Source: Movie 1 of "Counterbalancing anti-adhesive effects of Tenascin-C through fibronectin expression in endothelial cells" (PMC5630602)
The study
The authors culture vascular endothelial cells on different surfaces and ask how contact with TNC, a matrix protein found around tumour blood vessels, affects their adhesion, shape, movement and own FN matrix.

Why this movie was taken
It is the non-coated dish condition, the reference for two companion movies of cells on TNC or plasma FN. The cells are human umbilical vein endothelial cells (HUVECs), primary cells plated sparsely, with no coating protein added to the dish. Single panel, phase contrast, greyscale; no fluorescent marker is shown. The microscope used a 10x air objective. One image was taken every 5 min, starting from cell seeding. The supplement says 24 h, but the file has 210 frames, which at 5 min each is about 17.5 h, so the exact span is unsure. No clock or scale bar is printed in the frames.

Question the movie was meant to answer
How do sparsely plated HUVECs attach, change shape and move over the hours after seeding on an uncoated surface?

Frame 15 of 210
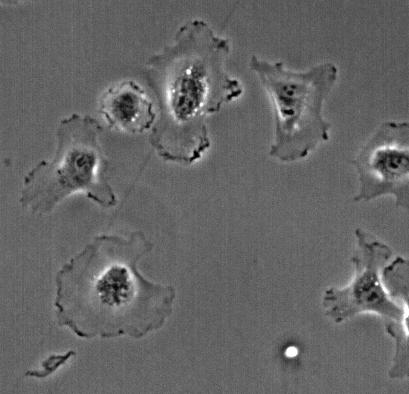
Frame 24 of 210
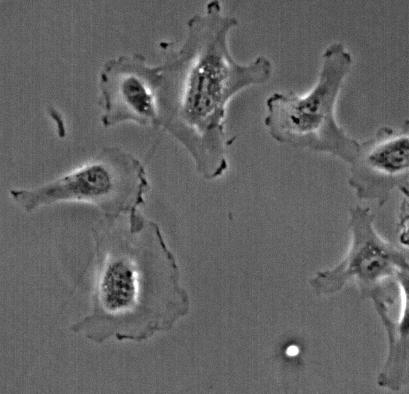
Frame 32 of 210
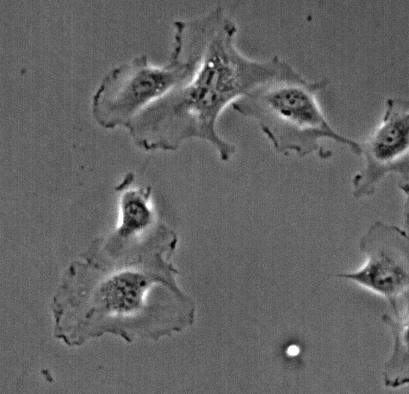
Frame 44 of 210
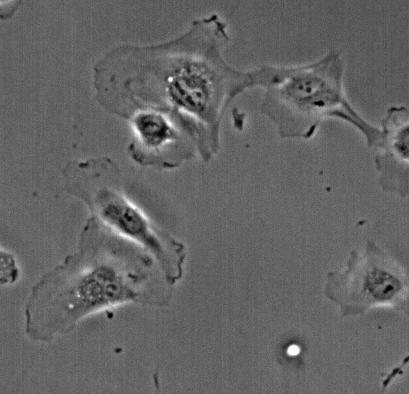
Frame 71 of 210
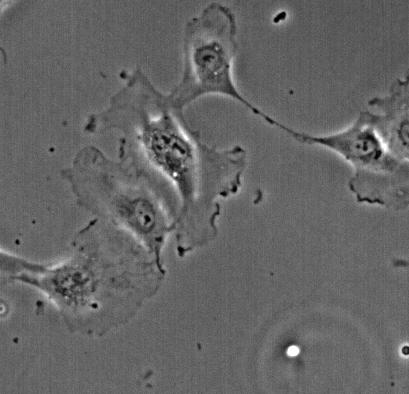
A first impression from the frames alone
The largest cell's nucleus and granules turn about half a turn while a neighbour orbits it in the same direction. Seen: the late-arriving cell travels from the largest cell's left side (32-36), under it (44-48), to its right (54-60) and then above it (66-72). Over the same period, the largest cell's most conspicuous bright granule moves from the top of the nucleus (36) to its left (44-48), lower left (54-60) and bottom (66-72). The rod-like nucleoli change orientation in step. By eye, nucleus and granules turn roughly half a turn or more anticlockwise, the same sense as the neighbour. The turn slows strongly once the neighbour moves off: the granule moves only from bottom to lower right by 98 and then stays there for hours. Established: nuclei can rotate in cultured cells through microtubule motors and actin flow, and endothelial pairs confined to small adhesive islands can rotate together. Inference: contact suppresses protrusion at a moving site, so the largest cell's actin flow and microtubule polarity are continually re-aimed, which drags nucleus and organelles round. Coupled rotation of a free, unconfined pair is not mentioned in the background or earlier notes.

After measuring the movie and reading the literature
Cell nucleus turns while two cells circle
Once, while two freely moving blood-vessel cells circled each other for three hours, the larger cell's nucleus turned about 220 degrees the same way, but in a second circling with another cell the same nucleus ended almost where it began.

What went against the idea comes first. The nucleus followed a circling partner in one of two encounters measured, and no perturbation or cytoskeletal label is available, so the cause is untested.

The largest cell in the uncoated-dish movie has a distinctive nucleus, a rod and several dots, with a bright granule beside it. For 20 frames the pattern hardly turns. Between frames 36 and 72, three hours, it turns anticlockwise by about 220 degrees (207-248 over template sizes). De-rotated crops show the same pattern throughout, and the granule, followed in every frame, moves 190 degrees. A fixed bead and static and synthetic controls exclude drift and tracker error. The observation is confirmed, and the turn is larger than reported.

Over the same interval the neighbour's bearing changes by 239 degrees. It is not simply crawling round a fixed cell: both cells move, and in frames 45-63 the large cell heads at right angles to the line joining them. This is mutual circling. Unconfined tumour-cell doublets do the same (PMC8491951), as do pairs on micropatterns (PMC4824460).

In the second encounter (frames 128-172) another large cell's bearing changes by 170 degrees in the same sense, and the large cell again moves round it. Yet the nucleus turns forward 40-58 degrees and then back, ending only 2.5-17.5 degrees from its start. The partner's nucleus does turn, by about 93-108 degrees by frame 180, but mostly after its bearing has stopped changing. So neither a moving contact nor circling is sufficient. The large nucleus also turned about 100 degrees between frames 92 and 144 without the first neighbour circling it. Within the first encounter the evidence on which partner leads conflicts.

Against chance, no window of the same length after frame 72 exceeds 80 degrees, and eight cleanly tracked nuclei in the fibronectin movie turned 12-63 degrees. I put co-turning of nucleus and pair at about 45% and coincidence with a spontaneous nuclear rotation at about 40%. The proposed contact, actin and microtubule mechanism gets about 13%.

I found no report of it in the source paper's passages on motion, Figs 3 and 6, or the supplement, which give tracks, speed and persistence only. Pair rotation and nuclear rotation are both known. What is left is a single near-match of the two in one free HUVEC pair, with a counterexample beside it.

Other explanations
1. Spontaneous nuclear rotation coinciding with a passing neighbour: about 40%. For: the second encounter is uncoupled; the nucleus seems to start 2-3 frames early; it turns about 100 deg later without neighbour 1; nuclear rotation in culture is established knowledge. Against: near-equal total angle and shared interval; no other window exceeds 80 deg after frame 72.

2. The first reader's mechanism (moving contact re-aims actin flow and microtubules, which drag the nucleus): about 13%. For: the protrusive edge lies mainly away from the neighbour in encounter 1 (by eye). Against: in encounter 2 the contact side moved 170 deg with almost no net nuclear turn; no label or perturbation.

3. Artefact (stage rotation, swapped granule, tracker drift): under 1%. Bead, nucleolar pattern, granule and controls exclude it.

4. Rearrangement of two nuclei rather than rotation of one: about 1%. The nucleolar pattern keeps its geometry.

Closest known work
Nearest opened: PMC8491951 (passages). MDA-MB-231 doublets on 2D culture without confinement almost invariably rotate, with reversals; described as position swapping, not rigid rotation. Same: free pair, mutual circling. Differs: tumour cells, repeated turns, many doublets; no nuclear angle in the passages read. What is left as new: the nuclear angle measured against partner bearing, 1 coupled event of 2, in endothelial cells.

PMC4824460 (passages): pairs on square or circular micropatterns take a yin-yang shape and rotate persistently. Differs: confined; no nuclear angle in passages read.

PMC9943890 (passages): freely expanding T84 colonies rotate; cites Huang et al. 2005. Differs: epithelial colonies.

PMC10259515 (passages): zebrafish hair-cell pairs rotate up to 180 deg, about half of pairs. Differs: in vivo, other cell type.

From memory, not opened: Levy and Holzbaur 2008 (dynein, nuclear rotation in fibroblasts), Kumar et al. 2014 (actomyosin, nuclear rotation), Huang et al. 2005 (endothelial cohort rotation). Leads only.

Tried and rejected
- My earlier idea that coupling needs the large cell itself to circulate: rejected, because in encounter 2 it also circulates and the nucleus does not follow.
- Cell heading as driver: over frames 140-176 heading turned +163 deg, nucleus -30; windows elsewhere also disagree.
- First granule tracker lost the granule after frame 60; replaced.
- Neighbour track after frame 78 and the neighbour's own nuclear angle: unreliable.
- Off-nucleus tracks discarded: 'mid' and 'tr', movie 3 seeds (187,187), (173,366), (311,163), main (98,262). Movie 2 large-cell tracks were unstable or off-centre, including one that read 90 deg.
- Other movie 1 nucleus: the bottom-left cell turned about 67 deg over frames 15-59 without being circled.
- Lag analysis: conflicting, no leader claimed.

